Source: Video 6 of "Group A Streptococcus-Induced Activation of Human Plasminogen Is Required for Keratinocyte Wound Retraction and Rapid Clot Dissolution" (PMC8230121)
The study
The authors use live imaging to examine how a skin-trophic, invasive strain of Streptococcus pyogenes (AP53R+S-), its plasminogen-binding M-protein (PAM) and its streptokinase act on scratch wounds in human HaCaT keratinocyte layers and on fibrin clots, with or without added human plasminogen.

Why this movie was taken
It is the bacteria-only condition of the clot assay, with no plasminogen added. A clot made in an empty dish from purified human fibrinogen and thrombin was labelled with DyLight 488 NHS-Ester, then given AP53R+S- (stated MOI 5) in serum-free medium. No keratinocytes are described in this assay. Two panels: left, greyscale transmitted light; right, green fluorescence from the label, which reports the fibrin. 60x objective, one image every 10 min for 10 h. Clock at top left of each panel; scale bar 50 µm. The first frame reads 10 min and the last 0 min, so the file probably loops; the clock should be followed.

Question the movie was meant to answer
Does the labelled fibrin change over time when these bacteria are present without added plasminogen, and if so, when and how?

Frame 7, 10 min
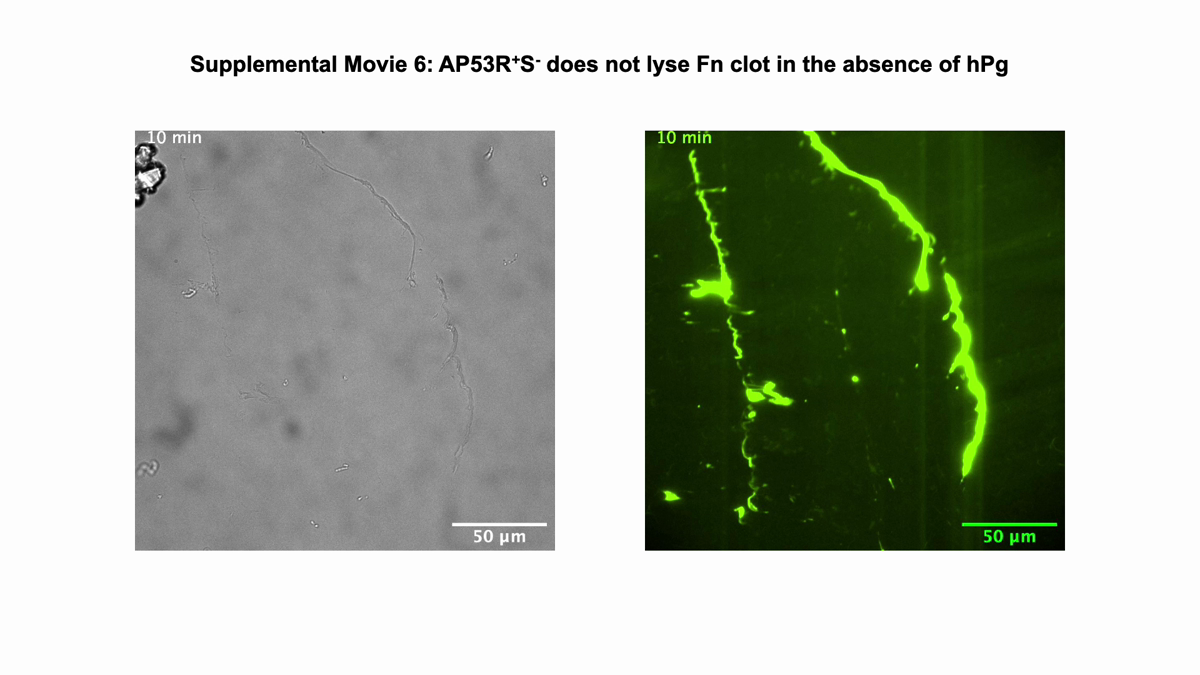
The system pairs a cell-free human fibrin clot with streptococci that can break down fibrin only by borrowing a host enzyme. Thrombin clips fibrinopeptides from fibrinogen, and the exposed sites let the monomers polymerise into fibres. Plasmin normally cuts these fibres. In other work, PAM holds human plasminogen on the AP53 surface, and the strain's streptokinase type activates plasminogen well only when PAM holds it (PMC7948469). Streptokinase has no proteolytic activity of its own. If "S-" means loss of the sensor CovS, this strain probably also makes little SpeB, a cysteine protease that is almost fully repressed in a covS mutant of another type (PMC5126071). The experiment therefore tests whether bacterial factors alone, or traces of plasminogen carried over in the fibrinogen, can erode the clot.

At 10 min the fibrin labels strongly, as two long, ragged cables with side tufts rather than an even mesh; both also show faintly in transmitted light. The thicker cable already has a break partway along, so that gap is a starting point and not lysis during the movie. Small beaded chains and pairs, probably streptococci, are sparse and mostly away from the cables, but one chain about 7 µm long now lies on the thinner cable's upper tuft, where there was none at 0 min. Lysis should appear as thinning, fraying or new breaks.

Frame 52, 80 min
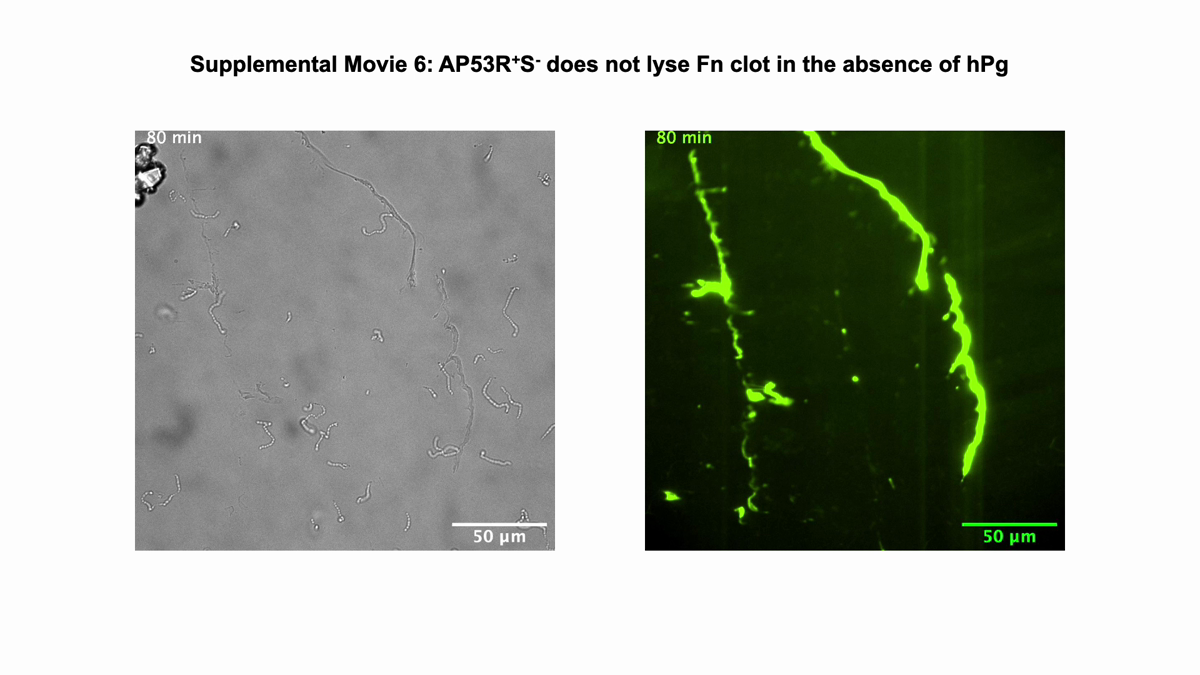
The streptococci are building up around the fibrin, but the fibrin is not yielding. By 80 min many more chains are in view, most of them appearing in the second half of the interval, and the longest are over 20 µm. Many chains lie where none was before, so settling from the medium adds to the rise. Growth is better shown by the chain on the thinner cable's upper tuft: it stays fixed at one end while lengthening from about 7 to 9 µm by 70 min, as expected when daughters divide and stay joined.

Other chains now cross or touch the cables, and one hangs from the tip of a side branch on the lower thick cable. Distance no longer explains the lack of lysis at those sites. The fibrin keeps its course, tufts and gap, with no new break. Its label has weakened, however: background falls by about a third and the finest strands lose more. Nearly all of that loss comes by 20 to 30 min, before most bacteria arrive, and then stops while they accumulate. That order fits early bleaching or loss of free dye and not bacterial digestion. So far neither contact nor secreted products visibly erode the fibrin, as expected if streptokinase has little plasminogen to activate.

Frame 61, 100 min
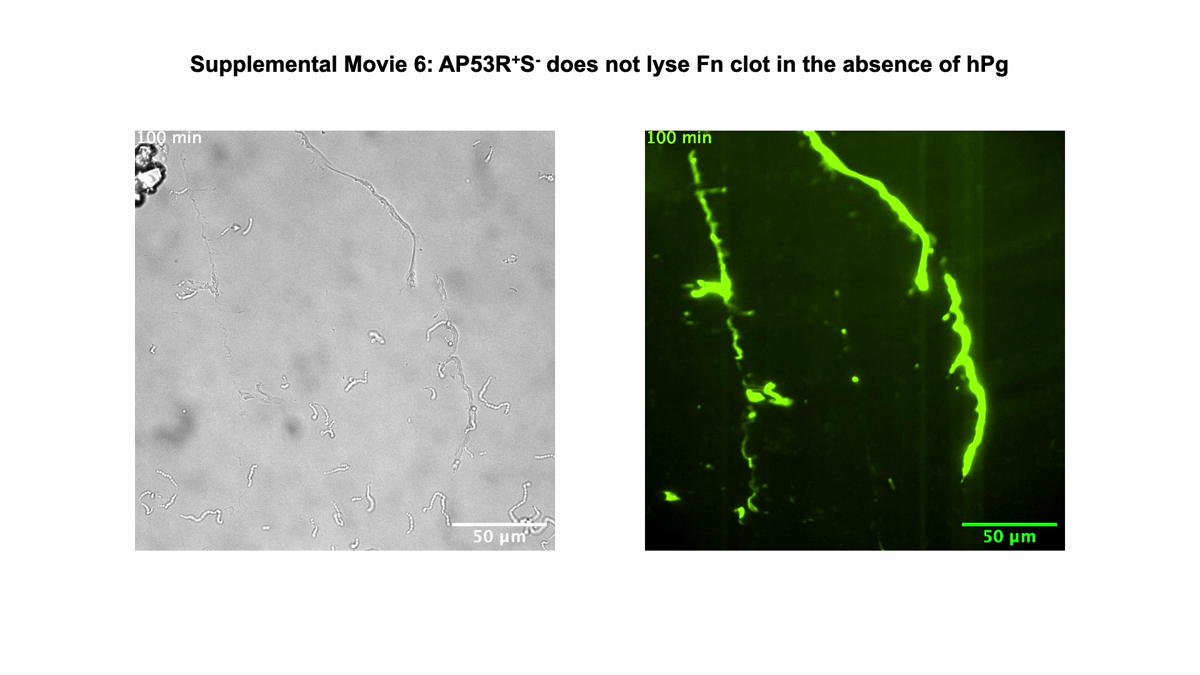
Most streptococci are only loosely associated with the fibrin, a few are anchored, and the clot remains intact. By 90 min the curled chain beside the upper thick cable and the chains crossing the lower end of its other segment have gone. By 100 min different chains lie along that segment. Streptococci have no flagella, so currents and settling probably carry them in and out. This turnover is too quick to be growth, and it makes chain number in the field a poor measure of division.

Two sites behave differently. A chain is still attached at the side-branch tip of the lower thick cable, and the chain on the thinner cable's upper tuft has held its place since 10 min while growing to about 11 µm. These are the better tests of contact, because bacteria have touched the same fibrin for at least 20 min at the branch and 90 min at the tuft. The labelled branch and tuft keep their shape and brightness, and both cables keep their outline and original gap. Lasting contact therefore causes no visible erosion, consistent with streptokinase lacking enough plasminogen to activate.

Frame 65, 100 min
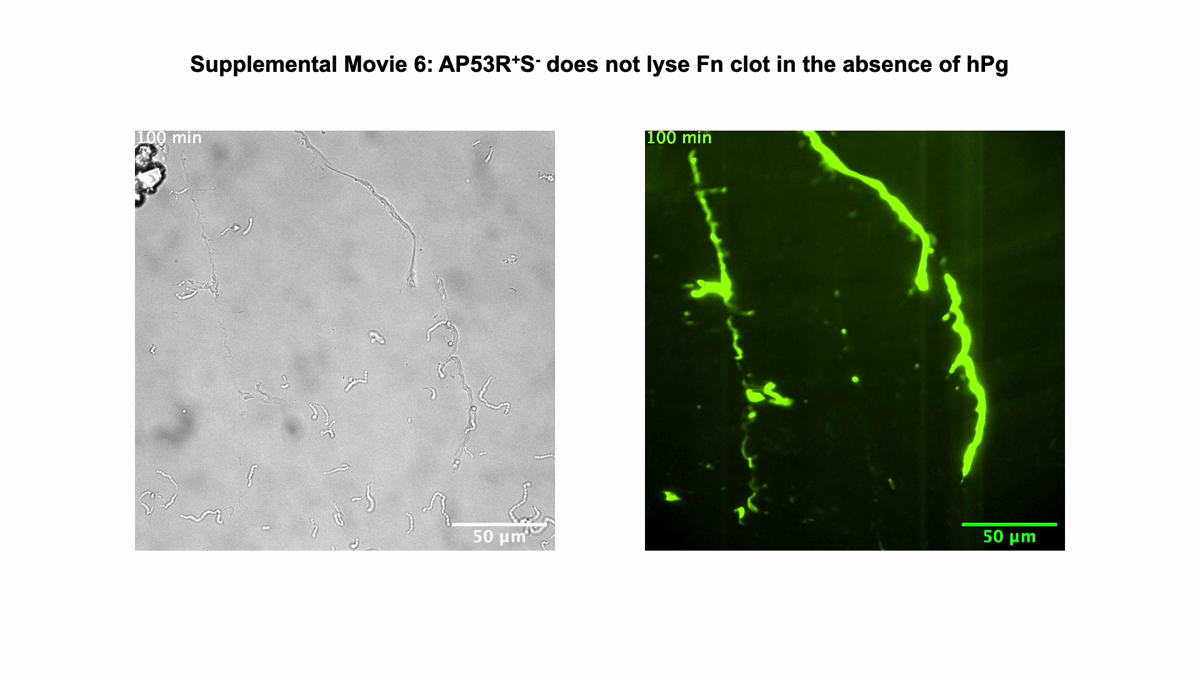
The clock still reads 100 min and every streptococcal chain and fibrin strand is exactly where it was. This is the same time point held on screen, so no biological time has passed, and the stillness cannot count as further evidence that the clot resists the bacteria or that the chains have stuck to it.

The held view does help to separate fibrin from bacteria. The lower side tuft of the thinner cable is labelled fibrin that shows in transmitted light as faint, frayed strands without beads. The upper tuft has similar fine strands, but the thick bright chain on its outer arm is bacterial: the strands were already there at 0 min, whereas the chain arrived by 10 min and has lengthened since. The claim of long bacterial contact at that tuft therefore stands. The beaded chains along the lower thick cable arrived only by this time point, so they are recent contacts.

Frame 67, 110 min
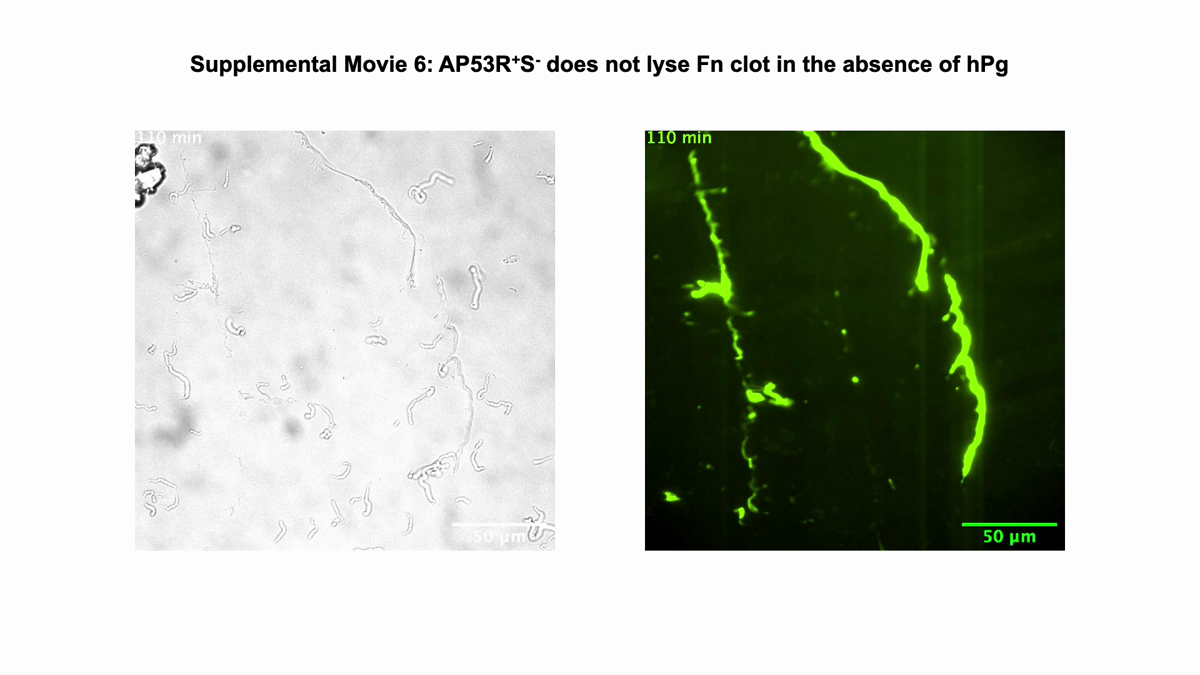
Most streptococci keep exchanging places on the clot, and the fibrin still holds. By 110 min most of the beaded chains along the lower thick cable at 100 min have left, so those contacts were brief. The fibrin they exposed keeps its width and edges. A tangle of chains now sits at the cable's lower tip. Ten minutes is too short for division to build it from the few cells there before, so chains probably drifted in and snagged on the fibrin or on each other. Their thicker look here comes with a brighter, altered transmitted image, so it does not show growth.

The two anchored chains stay: one at the thinner cable's upper tuft, the other hooked around the side-branch tip of the lower thick cable. Fibrin ends and tufts may offer more places to hold or entangle a chain than the smooth cable does. Both anchor sites, the tip beneath the new tangle and the original gap look unchanged. The tangle offers a denser local test, though it has had at most 10 min to act.

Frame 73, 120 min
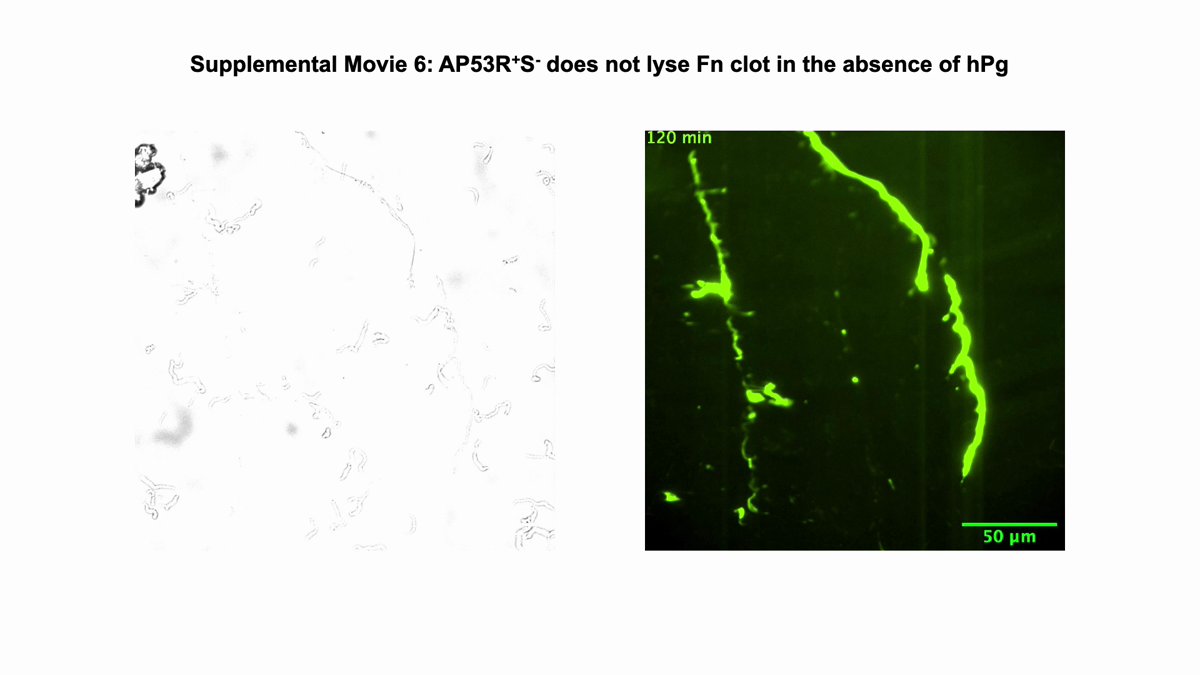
Most streptococci fail to hold on to the clot, and the fibrin remains undigested. By 120 min the tangle at the thick cable's lower tip has gone, so the snagging I suggested was weak, and the dense local test lasted less than 20 min. The labelled tip it left behind keeps its shape, neither thinned nor visibly pulled out of place. One possible reason for weak hold is that plasminogen's kringle domains can bind both PAM and fibrin, so leaving plasminogen out may remove a bridge as well as the protease precursor. In other work a PAM of this type (M53) did not bind fibrinogen specifically (PMC11917135).

The chains at the upper tuft and the side-branch tip remain, so attachment is uneven and not absent. Other chains now lie against the upper part of the lower thick segment and across the thinner cable above its upper tuft, renewing contact at fresh sites. The cables look fainter in transmitted light, but so does the whole overexposed view. The fibrin label keeps its width, brightness, tufts and original gap, so this fading is not lysis.

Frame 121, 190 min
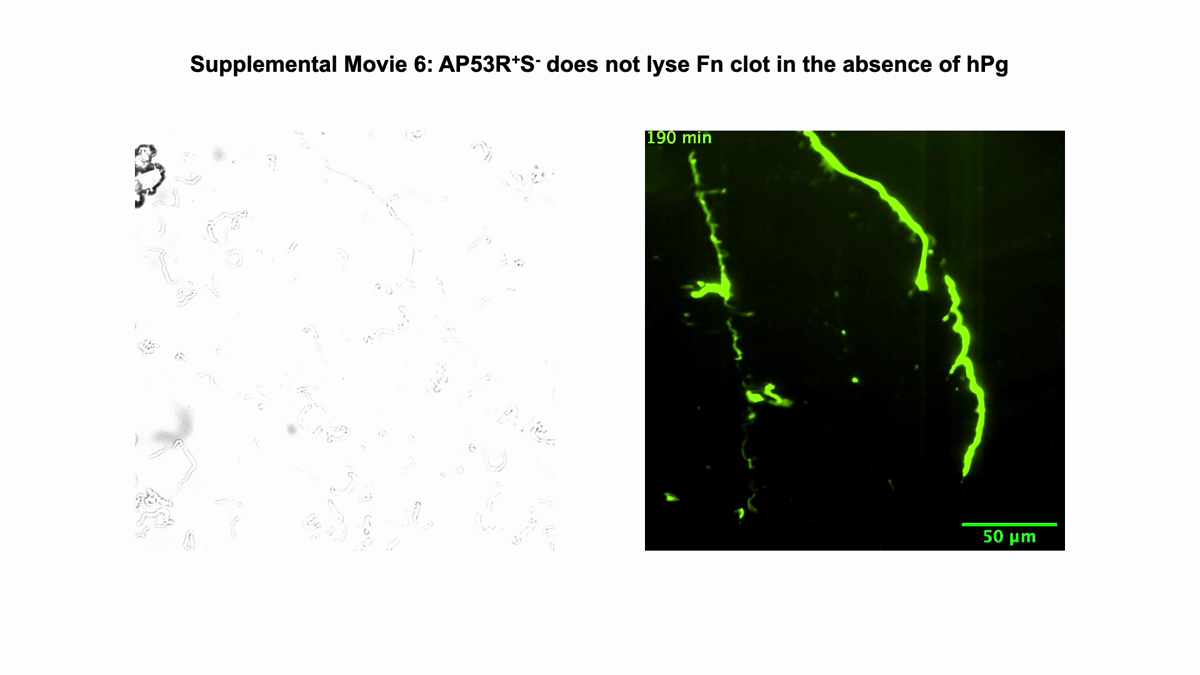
The fibrin label falls again while the streptococci are still sparse, and the fibres keep their layout. After holding steady for more than an hour, the label starts dropping at about 140 min. By 190 min the thick cable's bright profile has narrowed by about a quarter and the finest lower strands have lost most of their signal. The background drops at the same time. Strands of equal starting brightness dim similarly on the nearly bare upper thick cable, the occupied upper tuft and an isolated speck, which points to bleaching, dye loss or a change in imaging more than to digestion beside bacteria. Lower strands lose more, where background is also lowest, so slow local erosion is not excluded. A gap that restarts after a plateau is not what steady bleaching alone predicts.

The streptococci change more in arrangement than in number. A folded chain of roughly 40 µm lies near the lower left edge, and the loose group below it has become a dense clump, through growth, drifting chains or both. The clump overlies a small isolated fibrin fleck, which dims no more than strands away from it. The chain on the thinner cable's upper tuft is still in place after three hours, and the fibrin arm beneath it stays bright. Both cables keep their course and original gap.

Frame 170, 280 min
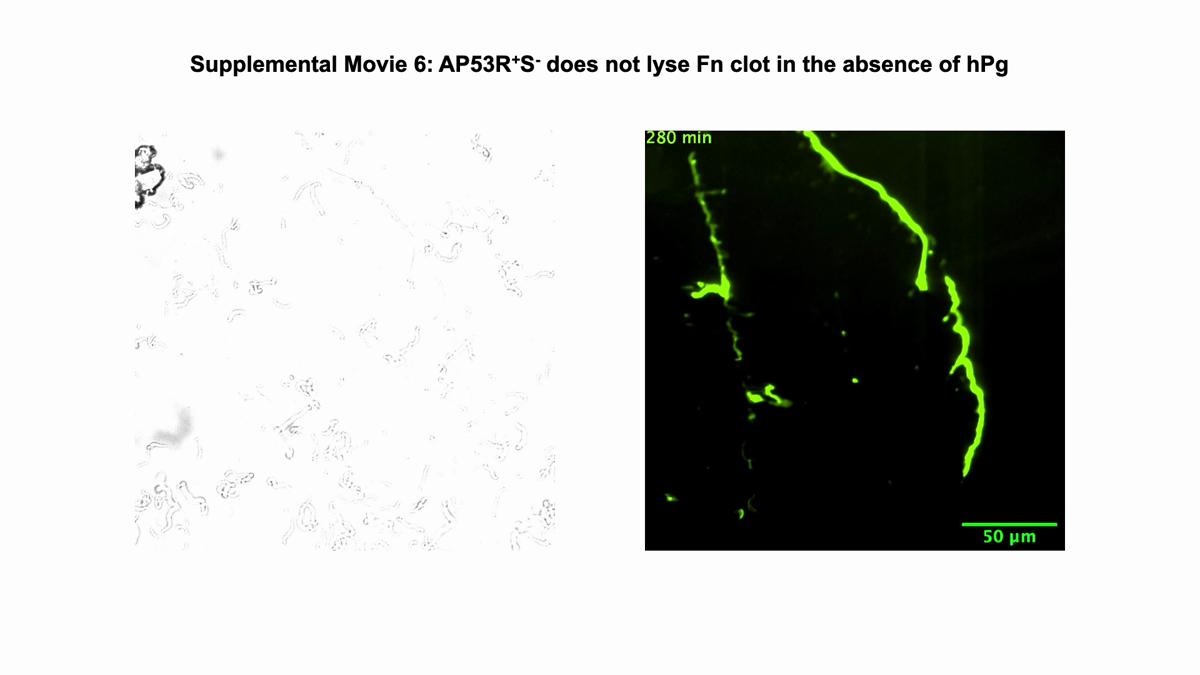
The fibrin still resists the streptococci after nearly five hours, which makes effective activation of carried-over plasminogen less likely. Plasmin digestion tends to feed itself: each cut exposes C-terminal lysines that bind more plasminogen. Here the label's decline slows instead of accelerating. The thick cable's bright profile keeps its width after about 190 min, both cables keep their course, the original gap does not widen appreciably, and the lower tuft's strands remain in place in transmitted light, which does not depend on dye. The thinner cable's faintest lower strands fade to fragments with the background. This fits bleaching or dye loss better, though slow erosion of the thinnest fibres cannot be excluded.

Most bacteria keep rearranging, with more chains now in the lower half of the field. The compact clump at the lower left has opened into looser chains, and the long folded chain above it is gone, so the clump was at least partly a loose, reversible gathering. Chains nevertheless remain on the upper tuft and around the side-branch tip of the lower thick cable, and the one on the tuft has kept lengthening. Growth is therefore going on at anchored sites even though turnover blurs it elsewhere.

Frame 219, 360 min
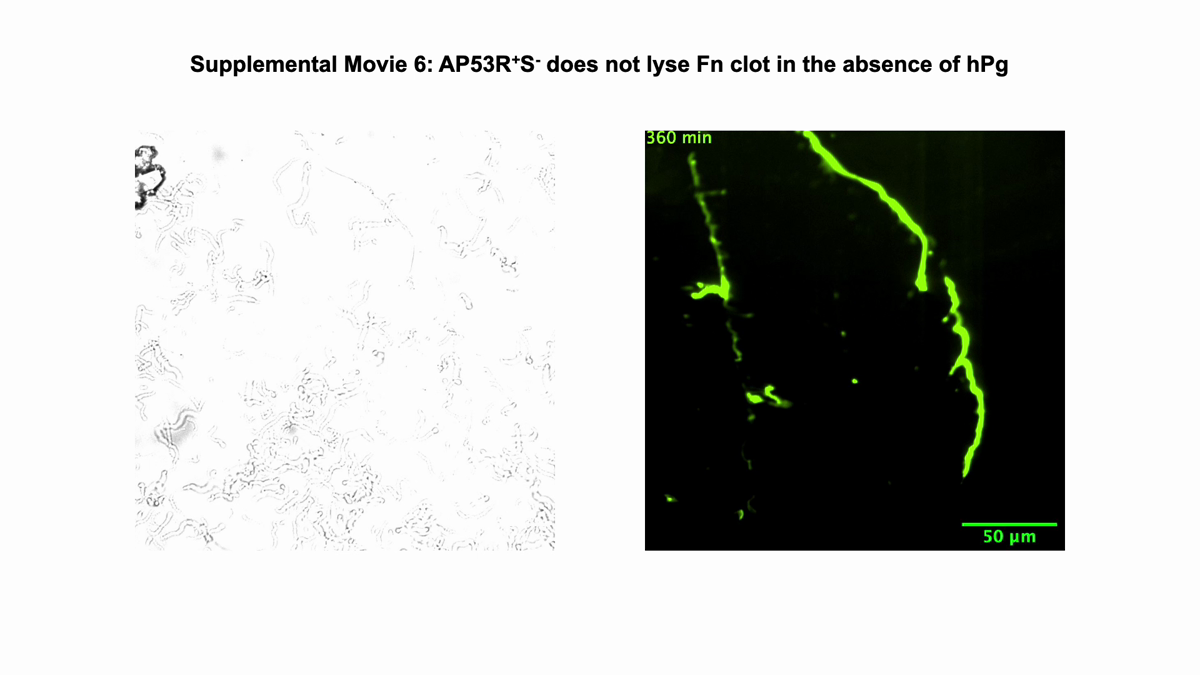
The streptococci are now increasing clearly, but the larger population still does not digest the fibrin. Chains fill in progressively across the lower field, where the area they mark roughly triples between 280 and 360 min to make a loose mat. Chains still move: only about half of their outline stays in place from one image to the next, much as before, so settling probably still feeds the mat along with growth. A hooked chain left of the upper thick cable keeps near its place but is about 30 µm long both at 250 min and when it straightens at 340 min, so it is not clear evidence of growth; the larger loop there at 360 min may include a second chain. The chain anchored on the thinner cable's upper tuft is the safer sign.

The mat now reaches the thinner cable's lower tuft, bringing many cells close to fine fibrin, if they share its depth. More cells probably secrete more streptokinase, yet the tuft keeps its shape, the thick cable's label keeps its width, and both cables keep their course and original gap. The thinner cable dims a little further. Enzyme dose therefore looks less likely to be limiting than its missing partner, plasminogen.

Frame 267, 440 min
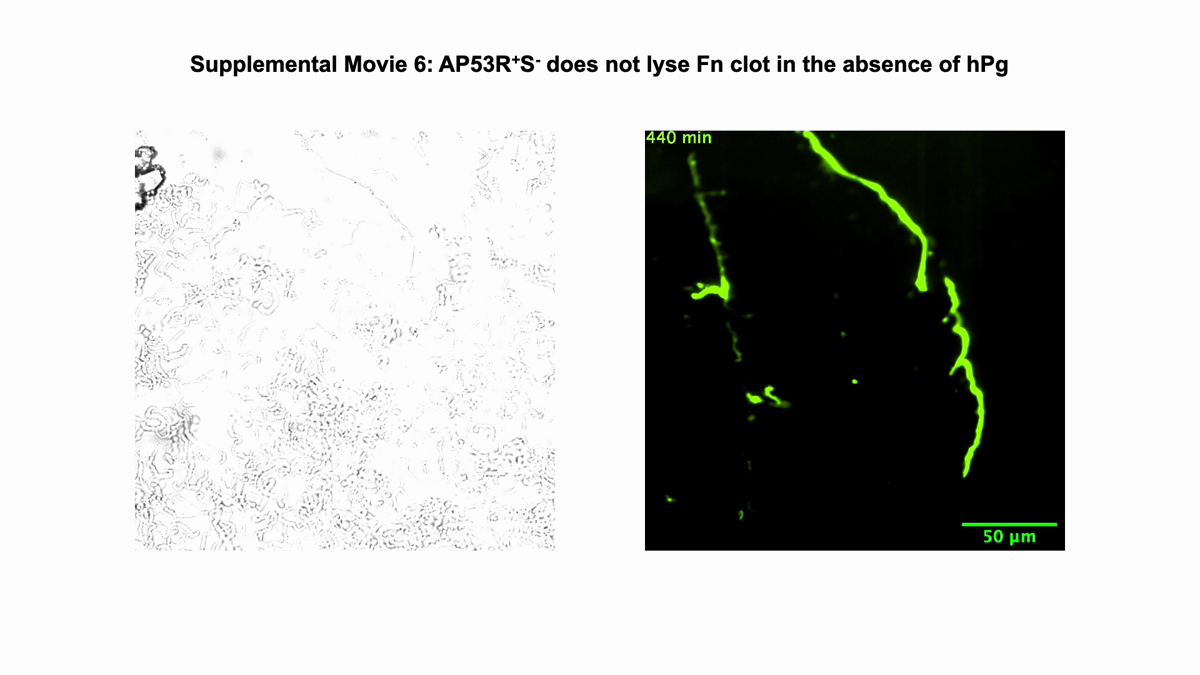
The streptococci have grown into a much denser population, yet the fibrin remains undigested. Chains fill the lower field and left side step by step, and the area they mark in the lower field nearly doubles between 360 and 440 min. A small cluster appears between the cables by 400 min and stays, and the chains on the thinner cable's upper tuft have become a tangle. Dividing, linked cells are probably now outpacing dispersal, with some settling.

The mat does not trace the fibrin: the upper thick cable stays nearly bare, while tufts and side branches hold chains. Attachment to fibrin is thus patchy, favouring ends and tufts. Chains overlap both tufts and gather beside the thick cable's original gap. The tufts keep their shape and the gap does not widen appreciably. The thinner cable, however, loses about half of its brighter label, and a narrow neck of the lower thick cable, just below the gap, drops to about two thirds of full display brightness. Both dim gradually in place, again compatible with bleaching or with slow erosion where fibrin is thin. Crowding alone evidently does not supply fast, plasmin-like proteolysis.

